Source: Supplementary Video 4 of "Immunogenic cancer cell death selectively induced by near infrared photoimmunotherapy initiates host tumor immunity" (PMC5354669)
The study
The authors examine near-infrared photoimmunotherapy, in which an antibody linked to the light-absorbing dye IR700 binds a surface antigen and is then exposed to near-infrared (NIR) light. Here the cells are 3T3-HER2 (mouse NIH3T3 fibroblasts transfected with HER2); the conjugate is trastuzumab-IR700 (Tra-IR700).

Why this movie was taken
It is a control, a cell not treated with Tra-IR700 under continuous NIR light (700-950 nm). Imaging is label-free 3D low-coherence quantitative phase microscopy; the yellow-green rendering shows the amplitude of light reflected by the cell, mainly at membranes, not a fluorescent marker. Top: oblique 3D view with a grid; bottom: side view. The printed clock runs from -24 to 156 s, about 12 s per frame (16 frames); zero is probably light onset, though this is not stated. Scale bars 20 µm.

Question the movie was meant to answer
Does the shape or volume of the cell change over time under NIR light without the conjugate, and if so, how?

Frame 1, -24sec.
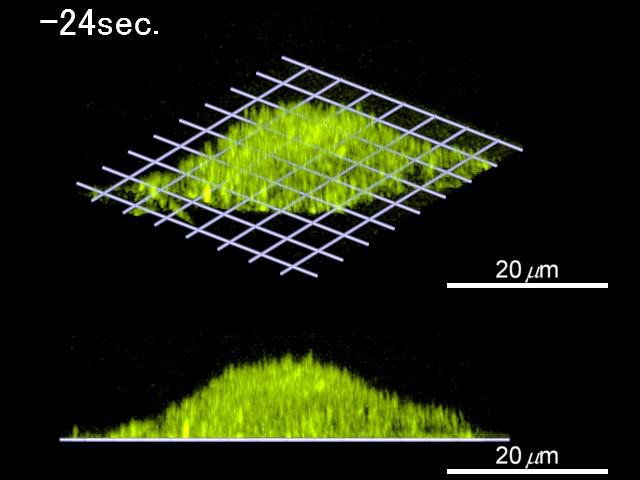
This fibroblast is an adherent 3T3-HER2 cell, held to the substrate by integrin adhesions and kept spread by the tension of its actin cortex and stress fibres. Its volume depends on a balance: impermeant molecules inside draw water in osmotically, and the Na+/K+ pump, working behind an intact membrane, offsets this by keeping sodium out. In photoimmunotherapy, light-activated IR700 on HER2-bound antibody is thought to damage that membrane, so that ions and water enter and the cell swells, blebs and bursts. This cell carries HER2 but no conjugate, so the experiment asks whether NIR light alone, including any heating, can upset the balance.

Before the probable light onset, the cell looks well attached and unswollen. It spreads over roughly 45 µm and rises to a dome about 10 µm high, probably over the nucleus, then slopes into thin margins, with a low extension reaching out at one end. No rounded blebs break its outline. The reflected signal comes from membranes and other refractive-index steps, so bright points may be organelles or adhesion sites, but cannot be identified; the fine vertical spikes are probably axial blur and noise rather than microvilli. This profile is the baseline for judging height, spread and volume.

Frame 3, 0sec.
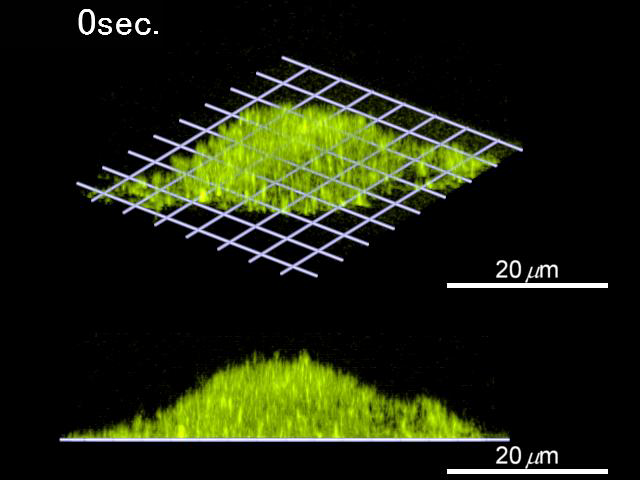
The fibroblast is remodelling one margin while the main body keeps its volume balance. On the flank away from the long extension, a low ridge about 5 µm high appears at -12 s where the cell had sloped down smoothly. By 0 s it sits about 2.5 µm closer to the dome, with a shallow dip between them. The likeliest cause is a membrane ruffle: actin polymerising at the edge lifts the lamella, which then folds back. At about 12 µm/min the crest outruns the rearward actin flow reported at the edges of spreading cells (0.5–7 µm/min, PMC2535565), so folding of the lifted sheet, or a new crest, probably adds to flow. A low bleb pushed out by cortical pressure, or cytoplasm shifting into the margin, could look similar; the patchier reflection beneath the ridge does not settle it.

The ridge is already there before the probable light onset, so it belongs to baseline motility rather than a light response. The dome stays near 10–11 µm and the spread is broadly unchanged, so whole-cell swelling is not evident. The thin extension looks more continuous along the substrate, perhaps through slight spreading, though its signal is near the noise.

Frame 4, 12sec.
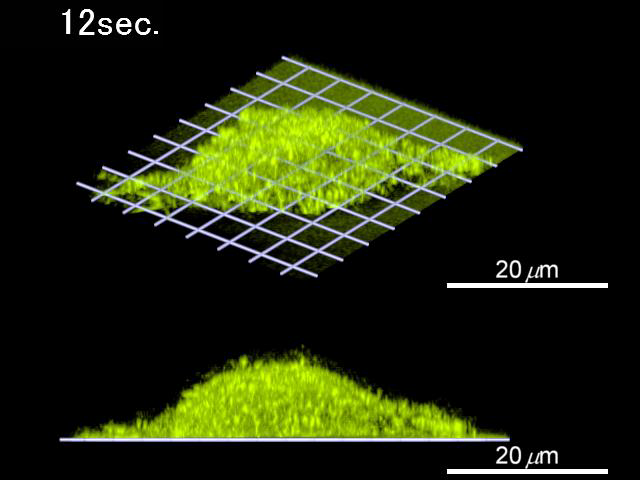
The fibroblast keeps its volume through what is probably its first 12 s of NIR light. The dome stays near 10–11 µm, the footprint is broadly unchanged, and no rounded bleb breaks the outline, so the cell shows no sign of the ion and water entry expected from a leaky membrane.

Its active margin settles instead. The ridge on the flank drops by roughly a micrometre and its dip fills, leaving a sloping shoulder continuous with the dome. A ruffle folding back into the lamella as its actin is disassembled would do this within seconds; a retracting low bleb remains possible. Since the ridge arose before zero, its flattening may simply complete that cycle, and one interval cannot tie it to light.

The cell's grain becomes finer with depth and a thin sheet brightens at the bare substrate, while the medium above the cell goes darker. With this instrument the group exposes cells by removing a 780 nm long-pass filter from the imaging lamp (PMC5732807); the broader spectrum would brighten the image and sharpen it in depth. This supports light onset between 0 and 12 s, and means the new texture cannot be read as membrane change.

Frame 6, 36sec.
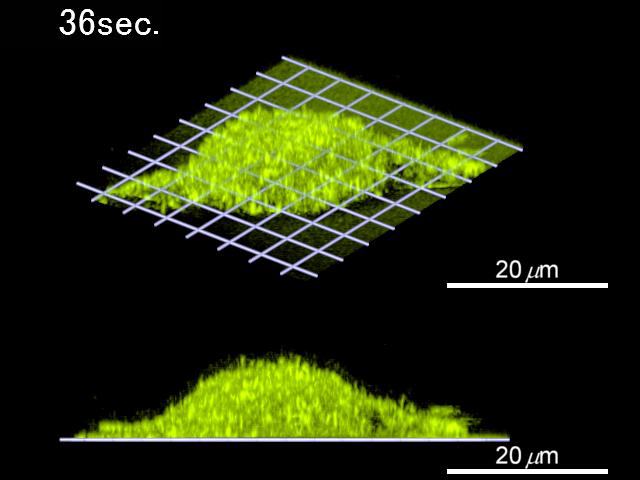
The fibroblast keeps reworking its edges while its body holds its volume, now about 36 s into the probable illumination. The dome stays near 10–11 µm over a similar footprint, with no rounded blebs, so the membrane and ion pumps still appear to contain any osmotic load.

The flank margin did not simply settle. Its shoulder sinks next to the dome and a low foot reaches outward at 24 s; by 36 s a thin shelf stands 3–4 µm above the substrate, its outer lip overhanging. A lamellipodium that advances, fails to anchor and lifts as a new ruffle would do this, driven by actin polymerisation. Its flat, streaky form favours a sheet over a pressure-filled bleb, though movement during the scan could add streaks. From 24 s a weakly reflecting pocket also opens between this margin and the body.

The opposite extension gathers its separate prongs into one narrower tongue, about 2 µm high and blunt by 36 s. Its tip does not withdraw, so the sheet is probably thickening or lifting rather than retracting, though its signal is faint. Similar ruffling preceded zero, so light need not be the cause.

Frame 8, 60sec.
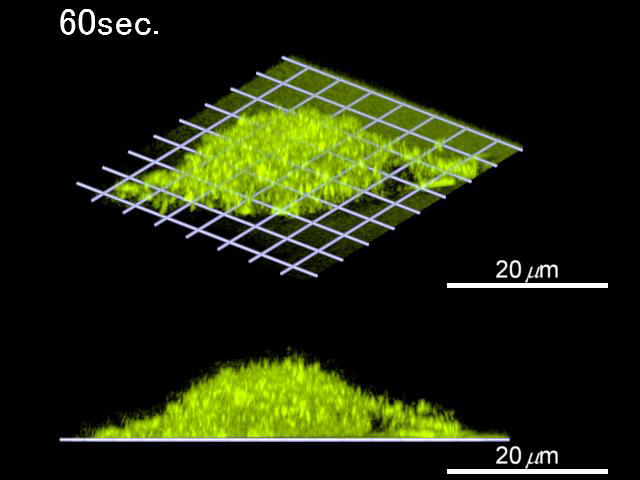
The fibroblast lifts and then draws in both margins while its body holds its volume, about a minute into the probable illumination. On the active flank, the overhanging lip is gone by 48 s, and by 60 s a ridge 4–5 µm high stands about 2 µm closer to the dome than the centre of the earlier shelf. This fits the lifted-lamellipodium reading: an unanchored sheet folds back and rides inward on actin retrograde flow. If it is the same fold, it moved at 4–5 µm/min, within the 0.5–7 µm/min reported for lamellipodial flow (PMC2535565).

The opposite extension does much the same. By 48 s it has risen into a shelf about 2.5 µm high with a blunt, overhanging end; by 60 s the shelf has collapsed to a slope and the tip has shortened by 1–1.5 µm, probably because weak adhesions yielded to actomyosin tension.

The body has meanwhile crept about 1.5 µm toward the extension since -24 s, starting before zero, though stage drift could contribute. Seen from above, the weakly reflecting pocket is a notch opening between body and flank lobe.

The dome stays near 10 µm without rounded blebs, so these changes look like edge motility rather than osmotic swelling; a light effect on retraction cannot be excluded.

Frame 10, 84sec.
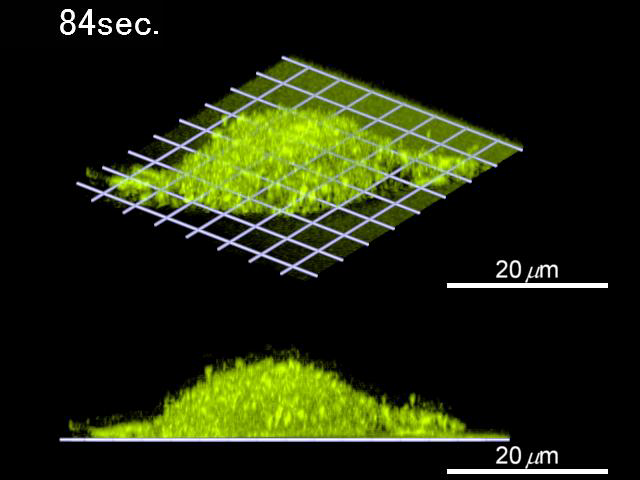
The fibroblast re-extends the margin it had just drawn in, so the shortening at 60 s was part of a protrusion–retraction cycle rather than the start of rounding up. The tip barely moves until 72 s. By 84 s the well-defined sheet has gained under 1 µm, while a faint, lifted piece 1–2 µm above the substrate stands about 3 µm beyond the old tip. New actin polymerisation probably drives a sheet outward before integrins anchor it. Some 15 µm/min is fast for steady lamellipodial growth, so unfolding of a lifted sheet, or a faint edge becoming detectable, probably explains much of that step. Behind it, the slope becomes a thin shelf meeting a steeper body flank, and a knob about 1 µm tall rises higher on the body's shoulder, perhaps a small dorsal ruffle.

On the opposite flank, the ridge keeps its height of 4.6–4.8 µm and creeps inward by just over 1 µm between 60 and 84 s, about 3 µm/min. A fold carried on rearward actin flow would do this. The pocket behind it fills in profile, although from above the notch stays open.

The dome remains near 10 µm without rounded blebs. Edges that both advance and withdraw suggest working actin and adhesion machinery, with no visible sign of osmotic swelling.

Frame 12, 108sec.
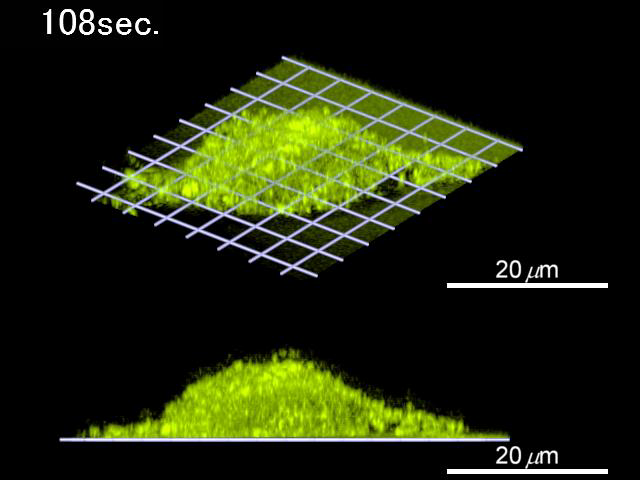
The fibroblast is still cycling its edges while its body holds its volume, now about 108 s into the probable illumination. The extension does not anchor its latest advance: its raised tip is continuous with the sheet but 1–1.5 µm shorter by 96 s. By 108 s the main tongue has withdrawn further, leaving separate patches, including a small one displaced sideways along the substrate. A sheet gripping at a few adhesions while actomyosin tension pulls back the membrane between them could do this, though faint parts may simply fall below detection. A compact bright spot about 2 µm across becomes prominent at the base of the body from 96 s. Bright spots have shown there repeatedly since before zero, so this may be a recurring or persistent structure, perhaps folded membrane, clustered organelles or an adhesion site. The knob on the body's shoulder persists at 96 s and is gone by 108 s.

On the opposite flank, the ridge lowers from nearly 5 to about 4 µm but stays in place as a narrow crest, so the ruffle is only partly settling. The notch behind it remains open from above.

The dome stays within 10–11 µm without rounded blebs. Local retraction without a rising body argues against both general rounding up and osmotic swelling.

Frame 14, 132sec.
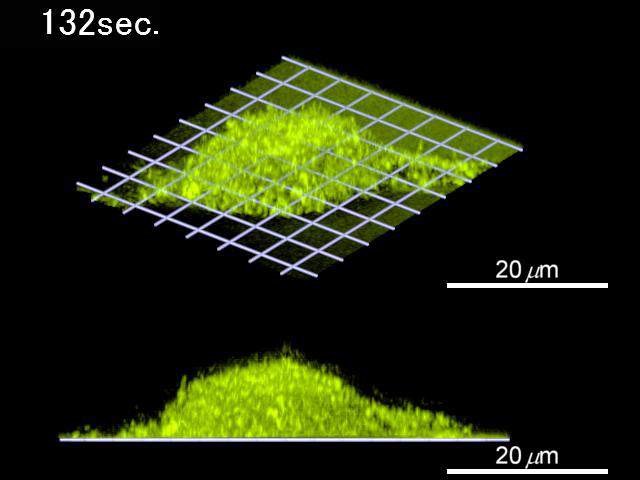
The fibroblast spreads low parts of its extension again while the thicker part thins. The patches along the substrate advance about 1 µm by 120 s and 1–2 µm more by 132 s, reaching the edge of the imaged field, so the true tip may lie farther out. Behind them the continuous sheet has broken back several micrometres and its height falls. Flattening of a thin lamella, with actin polymerisation at its rim, would do both, but the signal is faint and scattered retraction remnants could look similar.

On the body shoulder above this extension, the cell raises a narrow projection about 1.5 µm tall by 120 s. It holds its position at 132 s, which argues against passing noise and fits a dorsal ruffle or microspike. The compact bright spot also persists, as expected of anchored organelles or folded membrane.

The opposite margin loses its steep lip between 120 and 132 s and tapers outward, while the inner crest sinks to just under 4 µm, its lowest so far, as the ruffle settles. The main dome stays near 10–11 µm without rounded blebs, so there is still no sign of osmotic swelling after about two minutes of probable illumination.

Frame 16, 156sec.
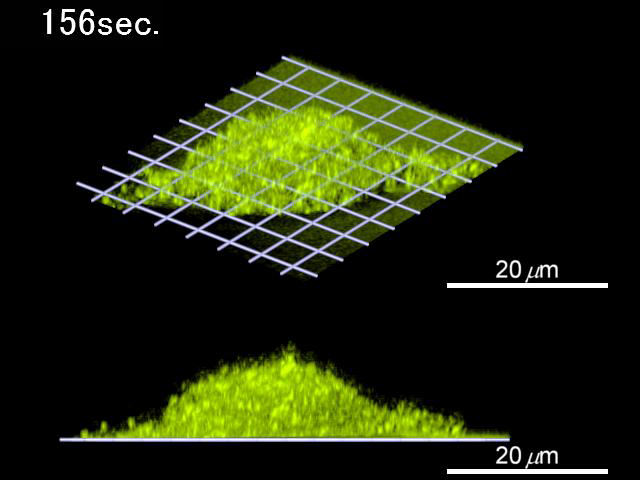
The fibroblast ends the movie still cycling its edges, with no sign of swelling. The extension draws back about 2 µm by 144 s and has not re-advanced by 156 s, leaving small raised spots near its tip. Its newest advance was probably weakly anchored and yielded to actomyosin tension.

The projection on the nearby shoulder has collapsed by 144 s, as a transient ruffle would. The compact bright spot disperses by 156 s, which fits unfolding membrane or moving organelles better than a firmly anchored structure.

On the opposite flank, the crest that had almost flattened sharpens again at 144 s, from just under 4 to about 4.4 µm, and largely holds at 156 s. It stands less than 1 µm inward of where it was at 108 s, so it is probably the same fold re-erecting rather than a new ruffle from the edge. Similar ridges preceded zero, so this need not be a light response.

The dome stays near 10 µm, with a narrow apex reaching about 11 µm and no rounded blebs. In the group's conjugate-treated 3T3/Her cells, more than 100 s of NIR light ruptured every cell (PMC5732807). Over about 156 s of probable illumination, this conjugate-free cell changes shape locally without visible osmotic swelling; these profiles cannot exclude small volume changes or later effects.

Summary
This adherent fibroblast combines a stable body with restless edges. An intact membrane and ion pumping normally hold its volume, while actin polymerisation, actomyosin tension and adhesion turnover reshape its margins.

At -24 s the cell is spread, with a dome about 10 µm high. A low ridge, probably an actin-driven ruffle, rises on one flank from -12 to 0 s, before or at the probable light onset, and settles by 12 s. That margin then lifts a thin shelf (36 s). From 60 s a ridge 4–5 µm high moves inward ever more slowly, almost flattens at 132 s and sharpens again at 144 s.

The opposite extension rises into a shelf by 48 s, collapses and draws in at 60 s, reaches out faintly by 84 s, withdraws and breaks into patches by 108 s, spreads low patches by 132 s and retracts by 144 s, as a weakly anchored lamella would. Throughout, the dome stays roughly 10–11 µm high, and no rounded blebs, bursting or general rounding up appear.

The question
The cell's shape changes locally, at its margins, but its volume shows no obvious increase. In profile, the area of the main body stays within about 2% from -24 to 156 s. The whole profile shrinks about 6% after 0 s, mostly because the flank thins. By the same measure, the conjugate-treated cells in the paper's other movies enlarge by about two thirds by 100 s (Video 1) and a quarter by 120 s (Video 2, a 5 s exposure). Other treated 3T3/Her cells all ruptured when lit for more than 100 s (PMC5732807). Ruffling at -12 and 0 s means the edge activity need not be caused by light.

The movie answers the question partly. It argues against gross swelling over about 156 s, but a profile is not a volume, faint edges and low blebs near the substrate may be missed, both ends of the cell reach the field boundary, and the baseline is short. The image sharpens in depth between 0 and 12 s, probably when the light is switched on, so small differences across that step are unreliable. This is one cell, and if the file were Video 3, dextran could be what prevents swelling; file order favours the untreated control.

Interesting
The body creeps about 1.7 µm toward the extension, mostly by 72 s and starting before zero, while a notch opens between body and flank lobe and the flank thins. This could be early translocation toward the extension. Confidence is low to moderate, because stage drift could mimic the shift, though not the flank's thinning. Substrate-bound beads as fixed marks would test it.

The weakly reflecting pocket beside the flank ridge, darkest in profile at 60–72 s, lines up with this notch when seen from above, where it narrows again by 132–156 s. Medium in a gap of the lamella therefore seems likelier than a vacuole. A membrane dye and fluorescent dextran in the medium would distinguish these.

The flank ridge slows from about 4–5 µm/min before 60 s to about 3, then 1–2 µm/min by 120 s. Known actin flow is likewise faster in the lamellipodium than in the lamella behind it (PMC2535565), so the fold may be crossing that boundary. Confidence is moderate that it is one fold; actin imaging at shorter intervals would test it.

A narrow apex reaches about 11 µm from 96 s onward. A small dorsal ruffle or cortical contraction could do this, but noise is likely enough that confidence is low.

